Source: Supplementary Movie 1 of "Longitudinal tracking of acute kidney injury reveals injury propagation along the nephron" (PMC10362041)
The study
The authors block one branch of the left renal artery in mice for 21 min, so that about half the kidney is ischemic, then restore flow. Through an implanted abdominal window they image the same tubules in the living, anaesthetised animal by 2-photon microscopy over days to weeks.

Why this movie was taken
It follows one field in a Mid region (border between ischemic and non-ischemic tissue) of a CycB1-GFP reporter mouse. Green GFP marks cells in S, G2 or M phase. Propidium iodide (red nuclei) marks necrotic cells; injected Alexa594-albumin, also red, labels plasma in vessels. Tubule epithelium is seen by its blue and green autofluorescence; merged colours are pseudocolours. Single panel of registered images, day printed top left; the caption lists days 0, 3, 7 and 14, but the last usable frame seen reads Day 7. Authors' symbols: ⊥ necrotic cells, arrowheads GFP-expressing cells, arrows granular casts (debris in the lumen), ω atrophic tubules. Scale bar 50 µm.

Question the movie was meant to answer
Where and when do necrotic and cycling cells appear in the same tubules after injury, and what becomes of those tubules?

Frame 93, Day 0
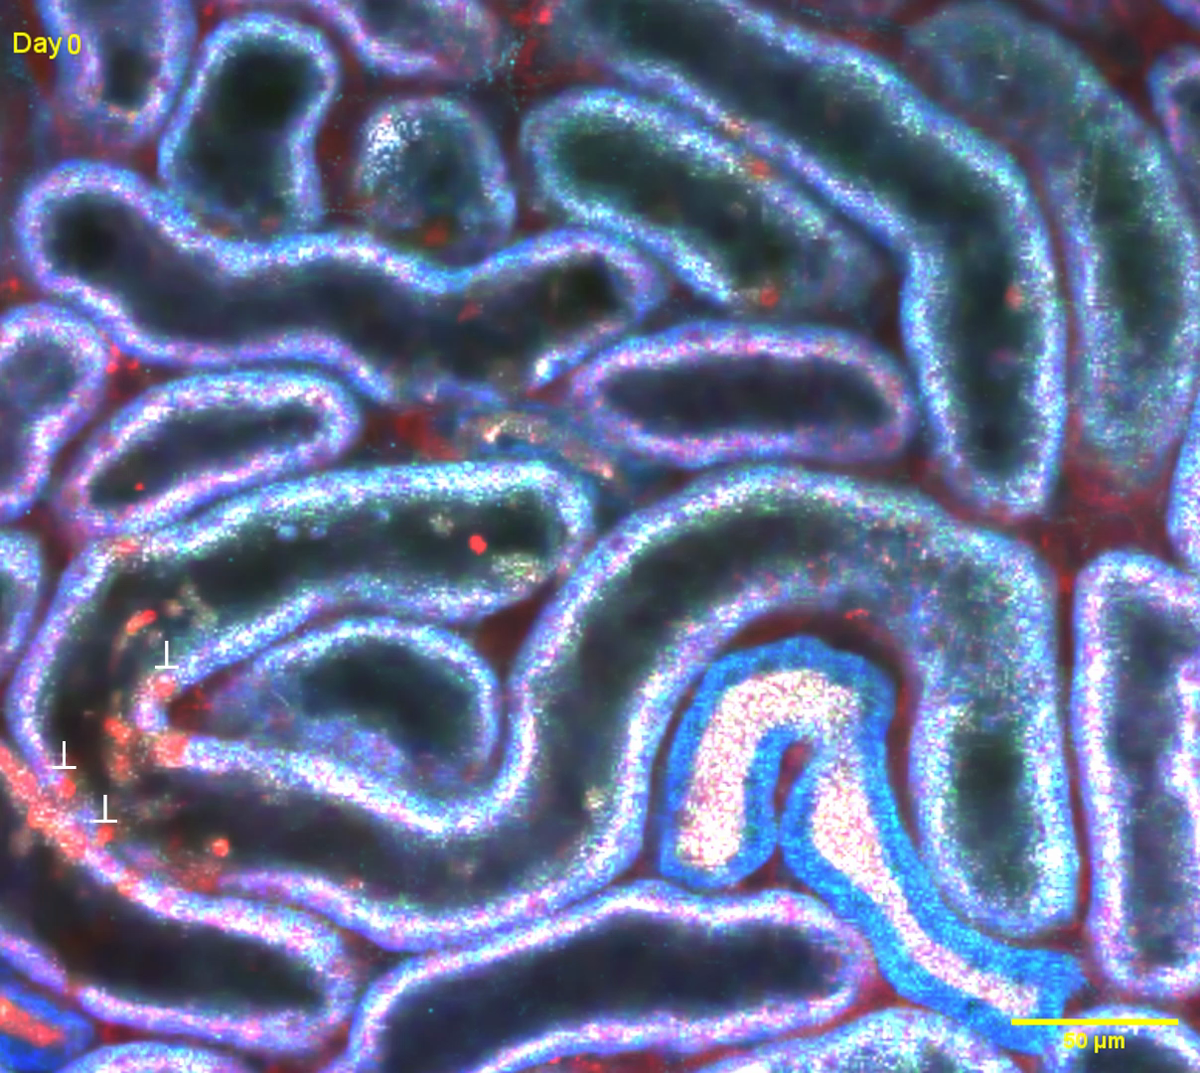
This is the superficial cortex of a living mouse kidney, where coiled tubules are packed among peritubular capillaries that carry the labelled albumin. Most profiles are probably proximal tubules, whose thick, mitochondria- and lysosome-rich epithelium is strongly autofluorescent. These cells normally reclaim most of the filtrate using oxidative ATP, so they are among the first to fail when flow stops. The looped tubule with a smoother, differently autofluorescent wall and a bright lumen is probably a distal segment; what fills it, concentrated filtrate or shed material, cannot be settled here.

At this border of the ischemic territory, the experiment asks which cells die, which re-enter the cell cycle, and whether each tubule recovers or atrophies.

On Day 0 the injury is focal but involves two tubules. Propidium iodide, which enters only cells with ruptured membranes, marks necrotic cells on both sides of the sharp bend of one tubule, and most densely where its outer wall abuts a neighbouring tubule, whose own wall is labelled too. Labelled bodies in the lumen at the bend, and one far up the adjoining limb, suggest that dead cells are already detaching. Elsewhere, most epithelium is continuous around open lumens, though intact membranes do not exclude sublethal injury. No cell stands out as CycB1-GFP-positive above autofluorescence, so there is no evident proliferative response yet.

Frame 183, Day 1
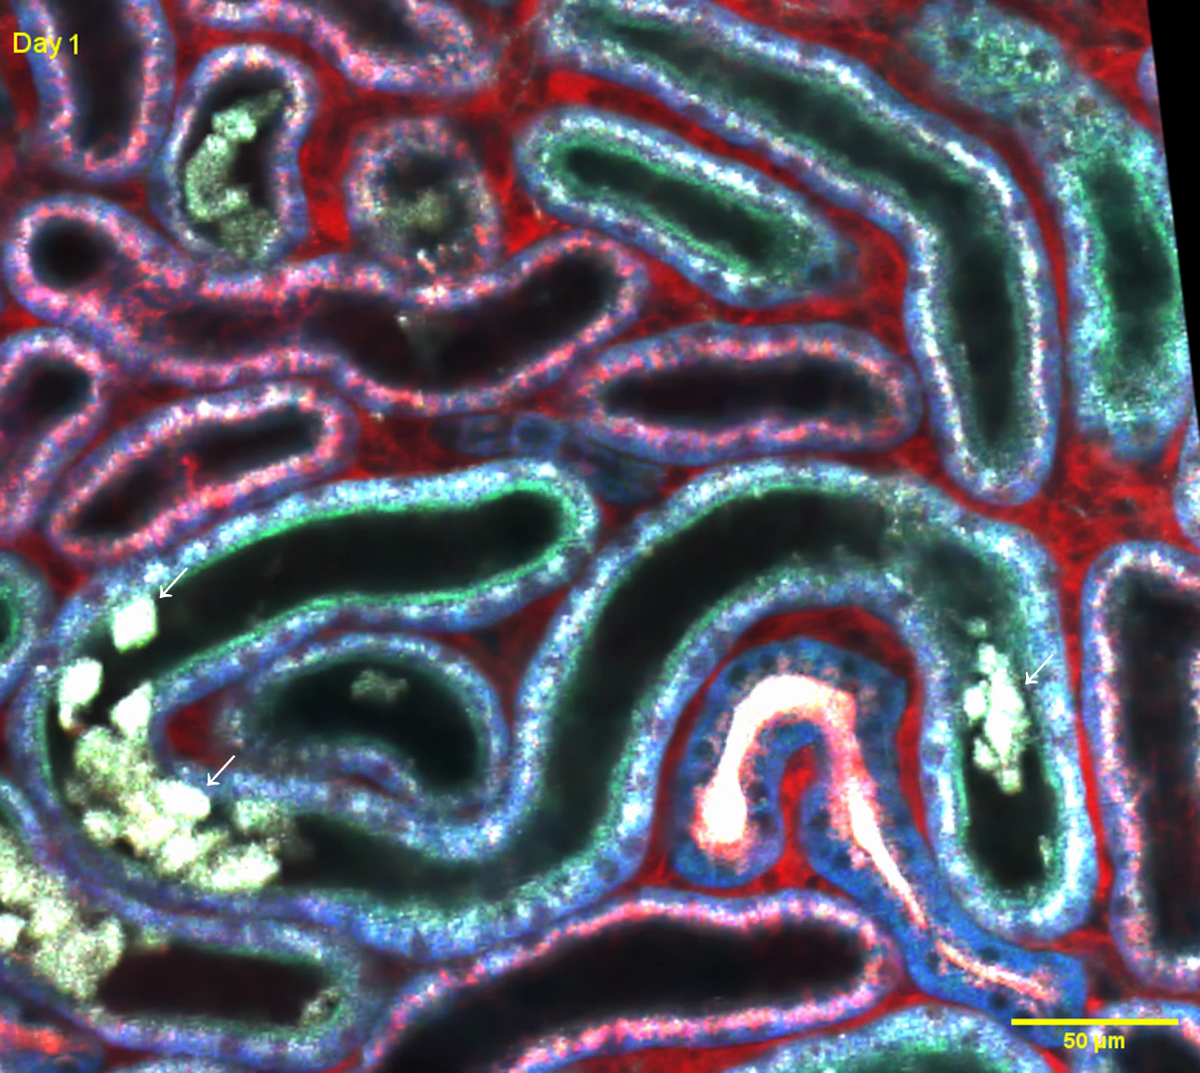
Over the first day the injured tubules shed their dead cells into the lumen. The propidium-iodide-positive cells are gone from the walls, and clumped granular casts (arrows) now crowd the bend of the loop and the same stretch of its necrotic neighbour. The casts shine in several channels, so they are probably compacted cell debris rather than GFP-expressing cells. Casts also lie in the far limb of this loop and in other profiles where no necrosis was marked on Day 0. Flow may have carried them there, as inferred for casts in initially non-necrotic tubules in the same model (PMC12542942), or cells may have died between sessions or outside this plane.

The bend is lined by a continuous wall about 10 µm thick, much as before, but dimmer and less granular than the rest of the loop. Survivors have probably closed the gaps, though their lysosomes or mitochondria may be depleted. The continuous luminal rim in some tubules is more likely apical autofluorescence than CycB1-GFP, so no cycling cells are evident yet.

Albumin-labelled plasma fills the peritubular spaces, indicating perfusion, though its greater brightness may reflect dose. Tubules with reddish apical puncta have probably endocytosed filtered albumin. The presumed distal segment's bright luminal column has narrowed, from about 17 to 10 µm in one limb.

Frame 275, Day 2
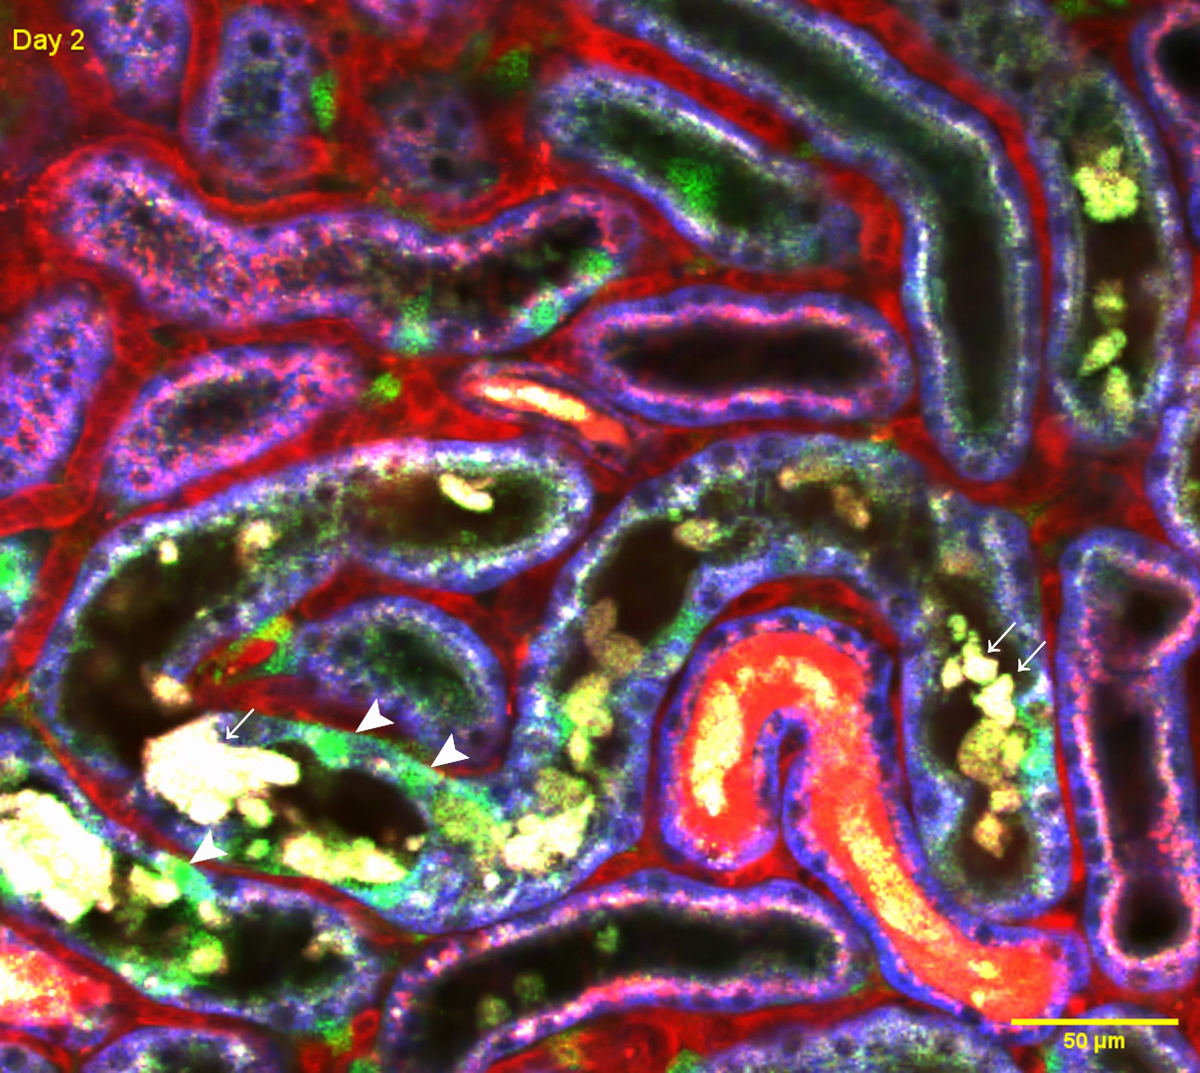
Between Day 1 and Day 2, surviving tubule cells enter the cell cycle. CycB1-GFP cells (arrowheads) now sit in the wall of the injured loop and its neighbour, right beside the casts, so the response is strongest where cells were lost. A few also light up in tubules with little or no visible debris, which may have suffered sublethal injury or lost cells outside this plane. The reporter shows S, G2 or M phase, not completed division; a G2 arrest would look the same. Small GFP-positive cells between tubules could be cycling endothelial, stromal or immune cells.

Clearance is incomplete. Casts now stud limbs that were open on Day 1 and a tubule at the edge of the field, while one small profile has lost its cast, so debris has moved downstream or shedding continues. The injured epithelium is more uneven and has lost its continuous luminal rim, probably through brush-border damage.

The presumed distal segment has reversed its Day 1 narrowing: its labelled lumen is now about 23 µm across and filled with red fluorescence, probably albumin that upstream cells failed to reclaim, though excreted dye could contribute. A second, thin-walled profile between the tubules, empty on Day 1, now holds the same fluid and a bright cast, so protein and debris are probably reaching more than one distal segment.

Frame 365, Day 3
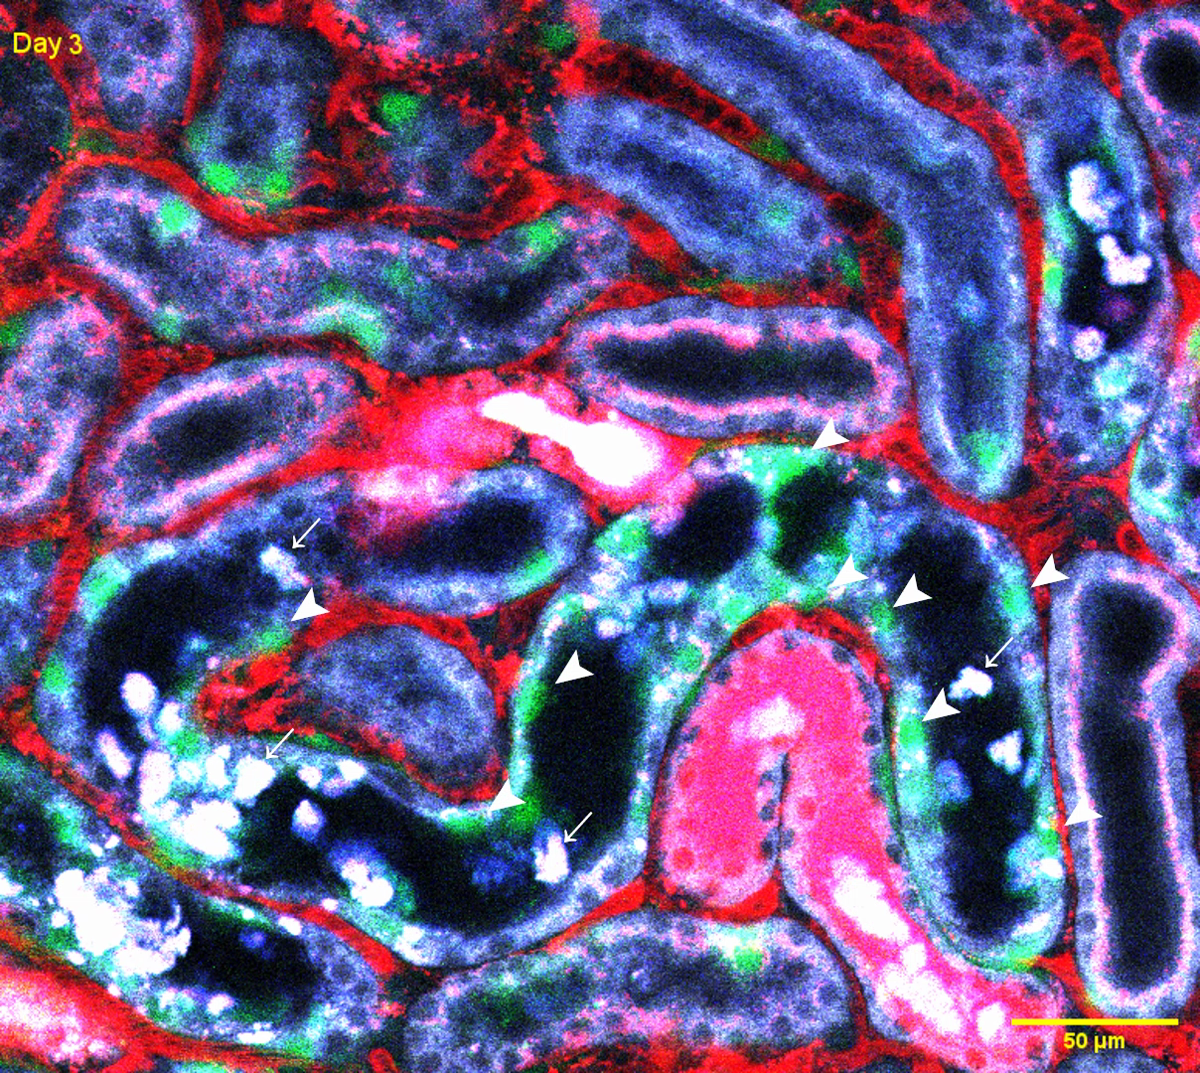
The proliferative response has spread from the site of cell loss to most of the injured tubule. CycB1-GFP cells (arrowheads) now line both limbs and the crest of the loop, so survivors along its length have probably entered the cycle, not just those bordering the Day 0 necrosis. Some are flat and elongated where the wall has thinned to about 5-7 µm, as expected of dedifferentiated cells that spread over denuded basement membrane while they cycle. Elsewhere the wall stays thick, and at the crest positive cells bridge the lumen in this plane. Scattered positive cells also appear in neighbouring tubules, whereas three profiles that keep an even luminal band of labelled albumin show almost none, suggesting that local injury drives the response more than a signal shared by all tubules.

Debris clears only partly. The loop's largest cast has given way to smaller clumps and visible cast area has fallen by roughly a third since Day 2, but only back to about its Day 1 level, and a large cast persists in the necrotic neighbour. Flow or cell uptake could remove it.

The presumed distal segment is wider still, with a thin wall and bright material inside, and the second distal-like profile is now distended too, consistent with continued protein leak or slowed outflow. Nucleus-sized red discs in the first could be propidium-iodide-positive cells, but albumin shares that channel.

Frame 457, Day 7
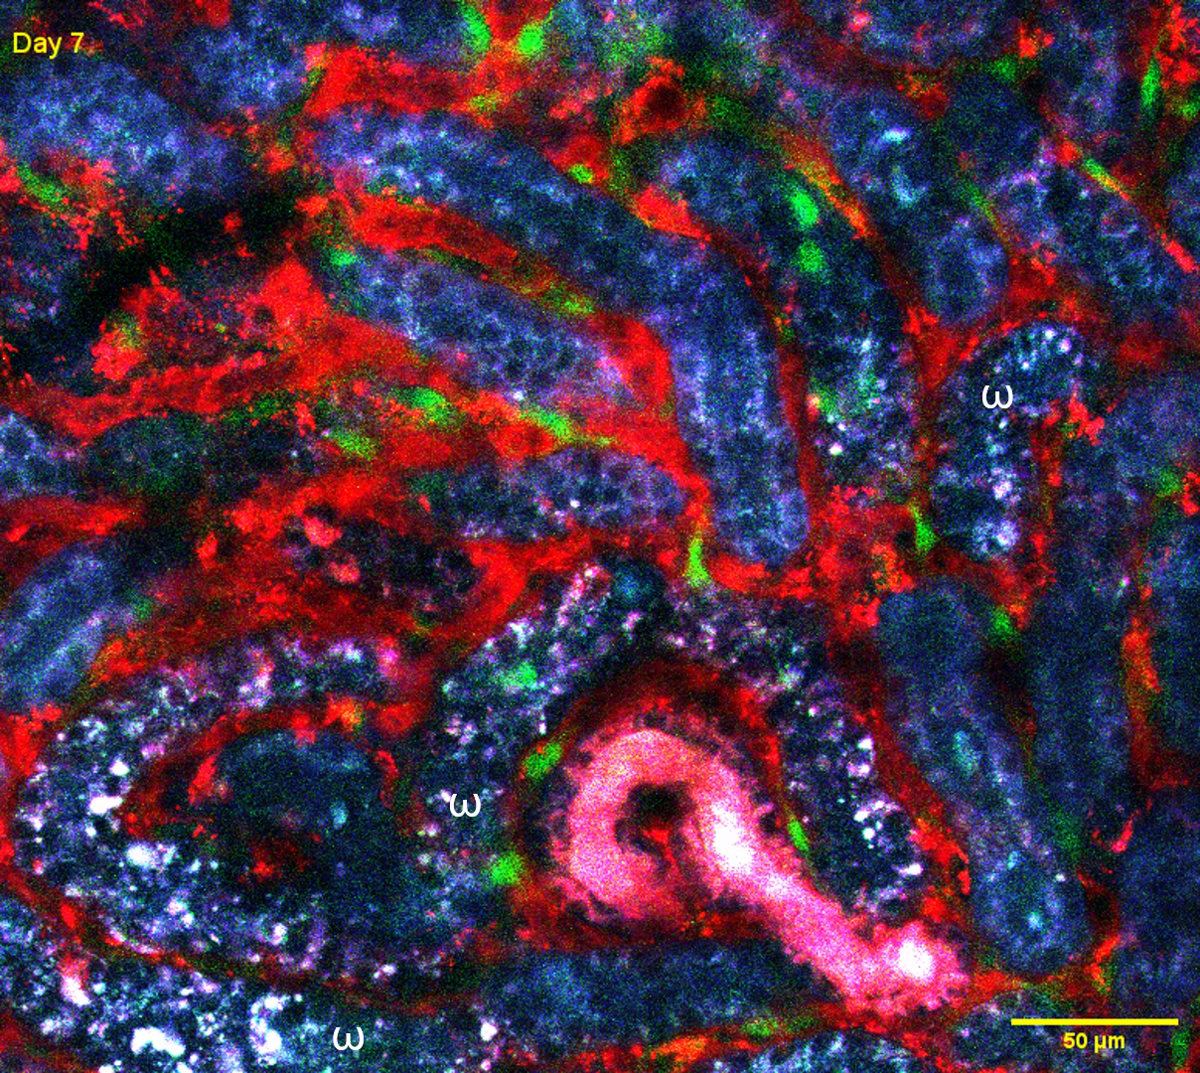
Between Day 3 and Day 7 the injured loop fails to recover, despite its earlier wave of cycling cells. It has lost its open lumen and shrunk from about 40-50 µm to 25-40 µm across, leaving a collapsed profile packed with fine autofluorescent granules, which the authors mark as atrophic (ω). They mark two other tubules as well: the neighbour that was necrotic on Day 0 and held a large cast, and one near the field edge that cannot be matched confidently but lies close to where another cast-bearing tubule ran. The granules are probably lysosomal or lipofuscin-like material in degenerating or debris-laden cells, mixed with trapped cast remnants. The distended lumen of Day 3 may therefore have been partly dilation upstream of an obstruction.

Few CycB1-GFP cells remain in tubule walls, and only about one in the loop itself. Most, roughly three quarters, now lie between tubules, many of them slender, along widened, irregular plasma-filled spaces; they could be endothelial cells, fibroblasts, pericytes or leukocytes. In the same model, PDGFRβ fibroblasts and pericytes also turn on this reporter, mostly around damaged, proliferating tubules (PMC12542942). The remaining cycling cells are therefore mainly interstitial, though fibrosis is not shown here.

Neighbouring tubules without casts keep a more even epithelium, but their lumens have also narrowed, perhaps from low filtration or a slightly different plane. The distal segment still holds labelled fluid.

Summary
Proximal tubule cells depend on oxidative ATP, so a brief loss of flow kills some of them, and the tubule must then clear the debris and rebuild its wall from survivors. On Day 0, propidium iodide marks a small necrotic cluster at one bend and in the adjoining tubule. By Day 1 those cells have left the wall, and granular casts crowd both lumens while albumin-labelled plasma fills the capillaries. On Day 2, CycB1-GFP cells appear in the wall beside the casts; by Day 3 they line most of the loop, whose wall has thinned in places and whose casts are smaller, though a large cast persists next door. Presumed distal segments meanwhile narrow, then fill with labelled fluid and distend. This looks like partial repair, but by Day 7 the loop has collapsed around fine granules and is marked atrophic, as are the adjoining cast-filled tubule and a third tubule near the field edge. CycB1-GFP cells now lie mostly between tubules. The injured epithelium therefore mounted a cell-cycle response without restoring this tubule. Retained debris, obstruction or incomplete cell division could each explain the failure.

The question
The movie answers it partly. Clear necrosis is seen only on Day 0 and is focal. Casts follow on Day 1, cycling epithelial cells appear first beside them on Day 2, and those cells spread along the loop by Day 3. Day 7 shows that the loop and its neighbour became atrophic despite this response, while some tubules without casts kept an even wall. What causes atrophy is not settled: only one field is seen, necrosis may have occurred between sessions or be hidden by albumin in the same channel, and the reporter cannot distinguish division from G2 arrest. The tissue also shifted by Day 7, so some smaller profiles, including the third atrophic one, cannot be matched confidently. The movie ends on Day 7, so late recovery or loss remains open.

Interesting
1. Necrosis was focal, yet nearly the whole visible loop became atrophic. Obstruction or widespread sublethal injury could extend the damage. Later work in this model also found that Day 0 necrosis predicts atrophy only weakly (r² = 0.07; PMC12542942). I am confident of the mismatch, but not of its cause. Tracking a filtered dye through the loop daily, with a mitochondrial potential probe on Day 0, would help separate them.

2. By Day 1, several tubules with reddish apical puncta lacked casts, while the injured loop showed few puncta. Proximal segments may differ in vulnerability, or injury may reduce albumin uptake, as reported for injured S1 segments (PMC12542942). Much of the loop already differed slightly in colour balance on Day 0, which favours a segment difference. I am moderately sure of the pattern. Imaging uptake before ischemia, then staining the same tubules for segment markers, would test this.

3. Cycling shifted from epithelium to interstitium by Day 7, including beside tubules not marked atrophic. Signals from failing tubules may recruit or activate fibroblasts, endothelium or leukocytes. The shift is fairly clear, but cell identity is unknown here; PDGFRβ cells are good candidates, since they enter the cycle in this model by Day 3 and stop by Day 14 (PMC12542942). Crossing the reporter to PDGFRβ, endothelial or myeloid lineage labels, with EdU and later collagen imaging, would identify the cells and test for fibrosis.

